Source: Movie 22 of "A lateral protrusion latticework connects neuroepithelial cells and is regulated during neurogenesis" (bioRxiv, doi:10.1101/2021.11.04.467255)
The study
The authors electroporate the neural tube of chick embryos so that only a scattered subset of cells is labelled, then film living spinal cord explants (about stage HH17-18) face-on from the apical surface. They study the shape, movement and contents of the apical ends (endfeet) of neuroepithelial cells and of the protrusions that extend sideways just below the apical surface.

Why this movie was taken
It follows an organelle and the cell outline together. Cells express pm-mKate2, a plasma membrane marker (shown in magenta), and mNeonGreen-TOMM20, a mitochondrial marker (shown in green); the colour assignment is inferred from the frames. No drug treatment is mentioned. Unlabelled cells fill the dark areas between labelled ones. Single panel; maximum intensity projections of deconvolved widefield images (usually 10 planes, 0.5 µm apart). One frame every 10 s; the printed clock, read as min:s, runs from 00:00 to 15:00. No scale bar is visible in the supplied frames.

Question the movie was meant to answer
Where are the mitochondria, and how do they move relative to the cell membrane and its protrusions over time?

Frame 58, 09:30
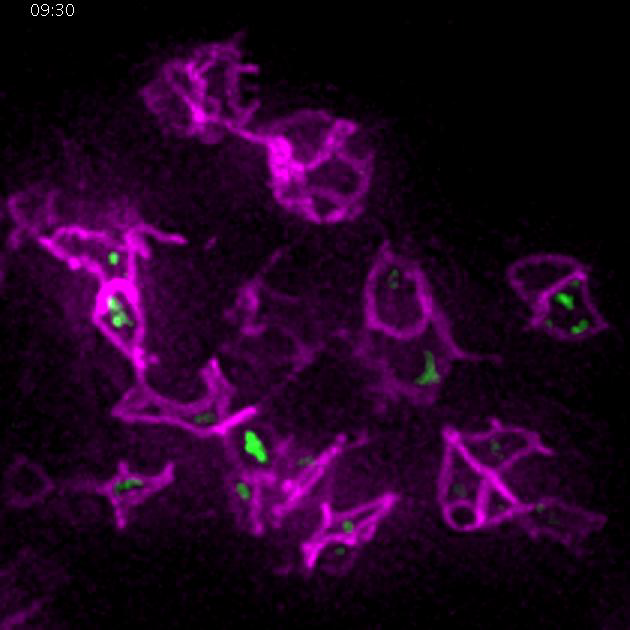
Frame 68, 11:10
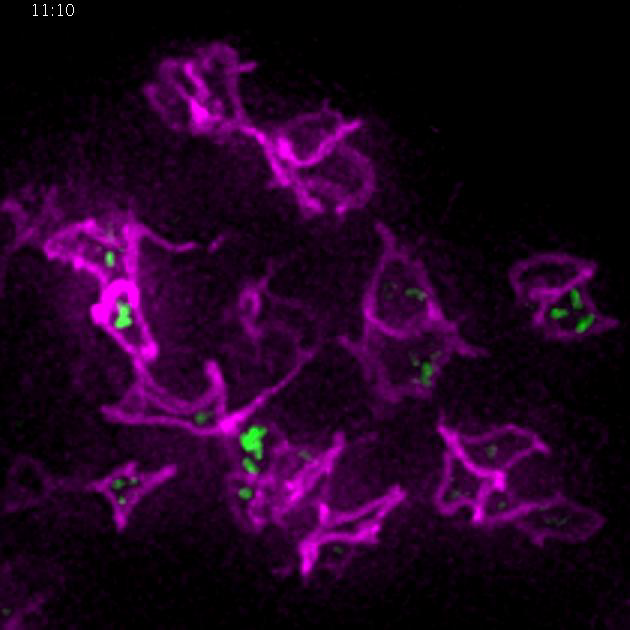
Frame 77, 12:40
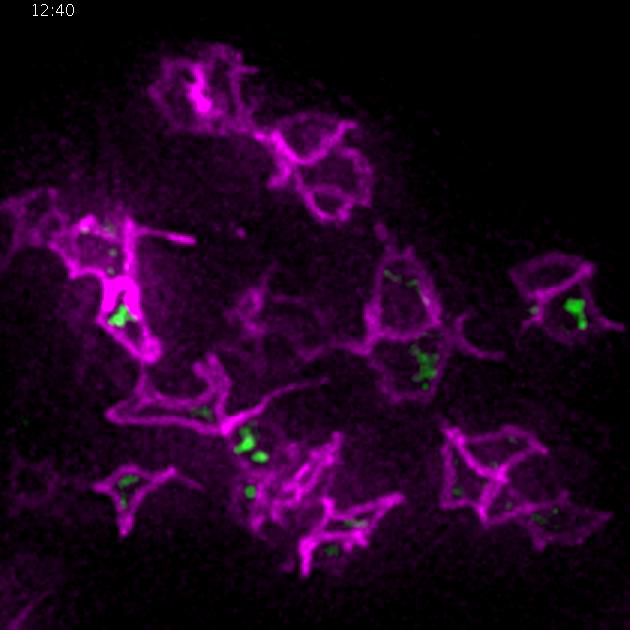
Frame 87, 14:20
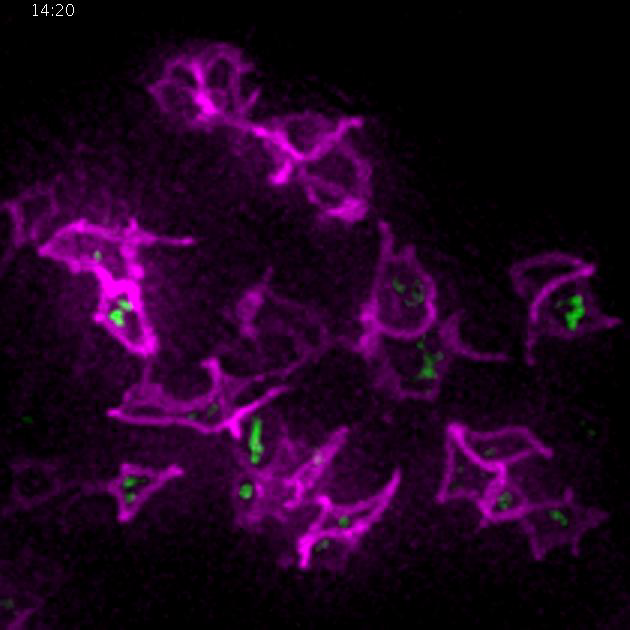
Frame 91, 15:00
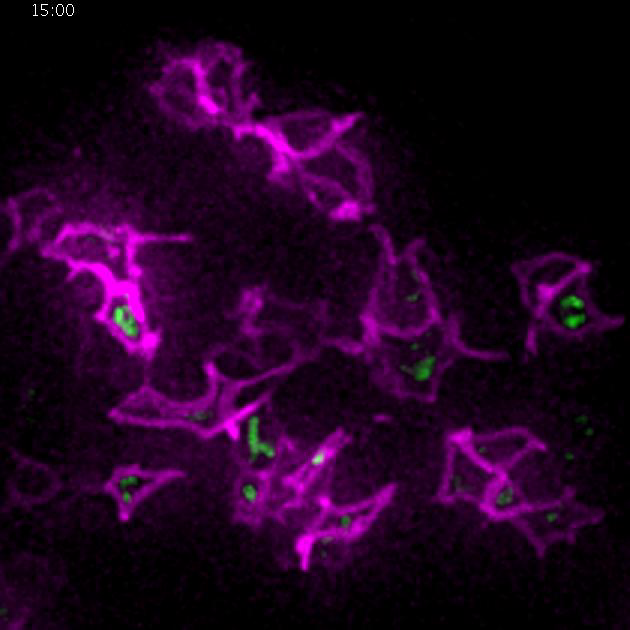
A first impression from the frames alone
Protrusions from two separate labelled pairs approach each other nearly tip to tip. Seen: the central pair's lateral process lengthens and straightens toward the isolated pair. From about 13:10 the isolated pair's shared border extends a spike into the same gap, and from 13:40 to 15:00 the two ends lie close together. The notes record each event but not that they point at each other. Inference: the cells may sense each other across unlabelled neighbours, or both may follow a common route such as an unlabelled junction. No fusion or contact is resolved.

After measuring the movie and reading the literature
Protrusions from two cell pairs nearly meet
In the developing chick spinal cord, side branches from two labelled cell pairs separated by unlabelled tissue come close together without visibly joining, a behaviour the authors already describe and film better in other movies.

What cannot be tested comes first: this movie is a flat projection without a junction marker, so depth, shared borders and guidance stay open. What follows concerns one event.

Neuroepithelial cells in the chick spinal cord send short processes sideways beneath their apical junctions. Only scattered cells are labelled, so these processes seem to cross empty space that is full of unlabelled neighbours.

The approach is real. After drift correction, the gap between the central and isolated pairs falls from mostly 4-5 µm to about 2.9 µm, then about 1.2 µm from frame 79 (a stricter threshold agrees). It was not steady: a dip to 2.8 µm at frame 34 reopened. The central process was already extended at frame 60, pulled back, and had regrown by frame 74. The late approach comes mostly from the other pair's branch, visible from frames 74-77. Tips are closest, about 0.6 µm, at frame 81 and about 1.7 µm apart by frames 85-88. The two are at roughly right angles; one points at the other tip, while the other runs past. No membrane signal above background joins them.

Do they sense each other? Undecided. In frame 85, 13 hand-listed protrusions show no general aiming (mean rank 0.51). An automatic test went the other way: tips rank 0.33-0.42 per site at +/-75 degrees (9-23 sites), weakening to 0.41-0.49 at +/-30. Branches that simply grow outward would give some such bias, and the test does not reliably recover the visible event. I do not count it as evidence for sensing, nor as its refutation.

Do they share a route? The central pair's two branches trace a C about 4 µm across, the size of one endfoot, and the lower branch lay on nearly the same line twenty frames before the partner branch existed. This suggests wrapping around an unlabelled cell. Yet the partner lies 1.0-1.6 µm outside that circle, so one shared round border is not shown.

The source paper already reports the behaviour: lateral protrusions extend around neighbours, and those of non-neighbours meet tip to tip, slide along each other and retract without fusing (Figure 4; Figure 9). Three of five movies opened show such meetings, all chosen by the authors. The published version agrees. This movie served only to show that mitochondria stay out of protrusions.

Mutual guidance after contact is known for fly cytonemes (PMC9203819); nothing here demonstrates it. I judge this an ordinary, weaker example of a reported behaviour.

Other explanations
(a) Mutual sensing across unlabelled cells (about 12%). FOR: the central branch points at the other tip; in frame 85 only 9% of its rotations end closer to another pair. A field-wide automatic test gives a mean rank below the chance value 0.5: 0.39 in 89 tip records, and 0.33-0.42 per site, 9-23 sites, after joining fragments, with every 95% interval below 0.5. AGAINST: the bias shrinks to 0.41-0.49 for +/-30 degrees, and the interval includes 0.5 or touches it in 3 of 6 settings; an outward branch is expected to be nearer other cells than one rotated back towards its own, so geometry alone can give it. 13 hand-listed protrusions in frame 85 average 0.51. In this event the isolated branch ranks unremarkably (0.28-0.50) and the central one varies from 0.05 to 0.51, so the test does not cleanly recover the visible approach. It neither shows nor rules out sensing.
(b) Both follow one border (a sub-case of the best explanation, about 35%): a single circle fails; a polygonal border or two cells' borders is not tested, as there is no junction marker.
(c) Different depths, so near only in projection (about 30%, compatible with the others): cannot be tested.
(d) Drift, focus or compression artefact (under 5%): drift is small and smooth and both branches persist over 10 or more frames.

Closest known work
PMC8995095 (published source; opened): same tissue and structures, tip-to-tip meeting of non-neighbours stated. Left over here: only that this one pair is not singled out, and no contact is resolved in it. PMC11789279 (opened): mouse spinal cord progenitors with dynamic protrusions reaching beyond adjacent cells, along the whole apicobasal axis; not specifically tip-to-tip. PMC9203819 (opened): Drosophila FGF source and recipient cytonemes polarise towards each other, a true case of mutual guidance, after receptor-ligand contact, in another tissue. PMC3104346 (abstract only): Drosophila notum filopodia making transient contacts between non-neighbours.

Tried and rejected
The first rotation null wrongly assigned some tips to a neighbouring pair (its 0.07 µm for the central branch is an error); rerun in a check. The first automatic null (p=0.0001) is not used as a significance: it counts the same protrusion repeatedly and treats broken fragments of one dim cell as different cells; a check joins fragments, drops that cell and averages by site, and a smaller bias remains that geometry may explain. Single-circle shared border failed. Faint thread at frames 81-83 is no brighter than background. One script failed on a missing module. The long lower-left process nearing the central pair's other side was seen but not tracked. Not run: depth, junction marker, geometry-matched null, inhibitor movies.

